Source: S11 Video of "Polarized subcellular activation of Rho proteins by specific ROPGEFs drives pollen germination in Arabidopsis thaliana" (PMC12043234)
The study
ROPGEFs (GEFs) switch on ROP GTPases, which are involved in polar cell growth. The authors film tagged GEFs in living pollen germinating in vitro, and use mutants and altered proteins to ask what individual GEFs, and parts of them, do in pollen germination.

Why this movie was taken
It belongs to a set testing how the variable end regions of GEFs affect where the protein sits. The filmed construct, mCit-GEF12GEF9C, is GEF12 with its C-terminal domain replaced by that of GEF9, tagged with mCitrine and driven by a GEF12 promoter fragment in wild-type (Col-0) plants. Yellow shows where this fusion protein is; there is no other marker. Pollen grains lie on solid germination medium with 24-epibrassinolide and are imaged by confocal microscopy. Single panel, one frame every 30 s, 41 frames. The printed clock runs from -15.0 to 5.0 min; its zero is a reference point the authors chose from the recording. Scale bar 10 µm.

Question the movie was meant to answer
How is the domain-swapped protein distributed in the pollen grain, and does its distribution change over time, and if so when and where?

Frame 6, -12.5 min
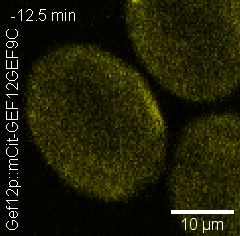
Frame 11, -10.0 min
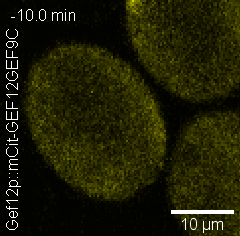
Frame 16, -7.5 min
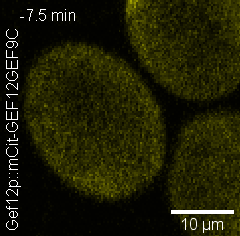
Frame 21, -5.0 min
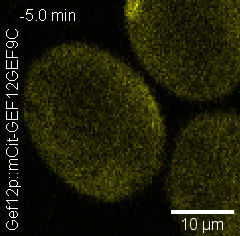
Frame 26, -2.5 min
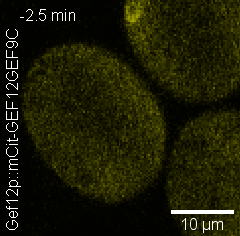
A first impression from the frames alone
Cortical domain travels along the membrane, and the second episode starts near the same place and moves the same way. Seen: the first domain starts near the upper neighbour, slides along the flank and ends as a small patch near the lower neighbour at -8.0 min. The second starts near the original position at about -6.0 min and drifts in the same direction by -4.5 min. Inference: protein probably binds at the leading side and leaves at the trailing side, so the domain behaves like a travelling wave or wandering patch. A repeated start point and direction suggest a persistent landmark or a cortical gradient (receptor, lipid, wall aperture, calcium). A purely random search would not be expected to repeat its path, although two passes are few.

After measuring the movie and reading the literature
Growth-activator patch slides, fades, and returns nearby
In one pollen grain about to sprout, a patch of a growth-switching protein slid about 12 µm along the cell edge, past the place where the tube later emerged, and faded, and a second patch then lit up close to where the first was seen to begin; in the four grains whose patches we could follow, three first patches slid but only two second patches returned near the first one's start.

The tests that would establish mechanism, namely volume imaging and bleaching, cannot be run on these single-plane movies, and the claimed repeat went against the reader in two of four grains. What follows is therefore narrow.

Arabidopsis pollen must choose where to push out a tube. The movie follows a hybrid activator, GEF12 with the tail of GEF9, in one grain.

The first patch travels. Its centre moves 12.4 µm along the outline in 5.5 min, also when the outline is redrawn in every frame, although one frame is out of line and the last are faint. The rear darkens as the front brightens. The patch also narrows, from 9-10 to 4.5 µm, which could account for some early movement. The grain appears fixed, but the authors had registered the stack.

A second patch lights up about 7.5 min later, its centre within about 1 µm of the first one's start. Its motion is not established: it creeps for three frames, jumps 8 µm in one, then stays. In the jump frame both neighbours dim and a neighbour's patch brightens, so focus may have changed.

Four grains, including this one, had trackable patches. Three first patches drift (this one, GEF8, GEF11); GEF9's does not. GEF8's does so after a pause, so no common steady speed is claimed. Second patches start near the first in two of four: here, and in GEF8 2-4 µm away. In GEF11 and GEF9 they start about 13 and 7 µm away. Only GEF8 clearly repeats direction, over four frames. GEF12 was too noisy to serve as a control and GEF12-GEF8C too diffuse.

A simpler rule fits all four: second patches form within about 5 µm of the tube site. Confinement around that site, rather than a landmark at the start, is preferred. First patches pass beyond the site in three of four grains, within the 5-10 µm zone the paper describes.

The paper reports two-phase, sideways-shifting patches in about half of grains and plots GEF8 and GEF11. It shows this hybrid only as stills and fixed-site intensity. New are the hybrid's measured drift, the overshoot, and the two-of-four return.

A self-organised patch is likely but inferred; flow of bound protein or an oblique domain could look the same. Yeast patches wander or reappear elsewhere, and Rho waves travel in animal cortex. Scoring first starts, second starts and tube sites in 3D over many grains would decide.

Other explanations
(1) Both episodes are merely confined around the tube site, so a near-coincident start is expected sometimes: favoured over a start landmark; fits 4 of 4 grains and the paper's own account. Chance of a match within 1-1.5 µm on a 28 µm flank is about 7-10% (inference), higher if the zone is narrower. (2) Refractory rear that recovers first at the start: predicts the repeat without a landmark, but S2 and S3 do not repeat and undershoot was slight here (40 µm: about 1.0 to 0.77) and absent in GEF8 (1.03 to 1.02); about 10%. (3) Bound protein carried by membrane or cortical flow: about 15%, not separable without bleaching. (4) Oblique domain crossing the focal plane, or out-of-plane rolling: about 15% for the first pass, not excluded by one plane; about 50% for the f21-22 jump. (5) In-plane rotation: unlikely, since an elongated grain would have to turn tens of degrees, though no angle was fitted. (6) Narrowing of a broad domain: may explain the first few frames, not the full 12 µm. (7) Neighbour contact as cue: cannot tell; the GEF9 patch forms on a side with no neighbour in view. (8) Noise: rejected for the main part of pass one and the second start.

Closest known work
Nearest: PMC12043234 (source, opened): biphasic accumulation and lateral drift of native GEF8/9/11, plotted in Fig 1B. Left as new: the drift measured in the GEF12-GEF9C chimera (1 grain), first patches passing beyond the tube site (3 of 4 grains), and a second start near the first (2 of 4). The overshoot fits inside the paper's '5-10 µm around the center', so it refines rather than contradicts it. PMC10569529 (passages opened, budding yeast mating): Cdc42 sites relocate erratically before stabilising. PMC6070293 (passages opened, fission yeast mating): patch disappears and reappears at a different cortical location, as also happens in 2 of 4 grains here. PMC4905281 (passages opened): travelling Rho waves in animal cortex. PMC4404733 (passages opened): vesicle and actin polarisation in germinating Arabidopsis pollen at 3 min or slower; no GEF patch in the passages read. PMC5225640 and PMC6070580: abstracts only.

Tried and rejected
First kymograph was contaminated by neighbouring grains after germination. A fixed outline suggested a second drift (f19-29, p=0.018); it is a one-frame step at a field-wide change. Refractory undershoot: not consistent. GEF12 as negative control: withdrawn as evidence, because its noise is twice that of this movie and only the brightest frames would have been detected. GEF12-GEF8C: the detector found nothing although brighter signal on one side is visible by eye, so its null is not evidence of absence. Steady common speed: withdrawn, GEF8 pauses before moving. True first starts are uncertain: the movies begin at -15 min and the GEF11 patch is already moving in frame 1.

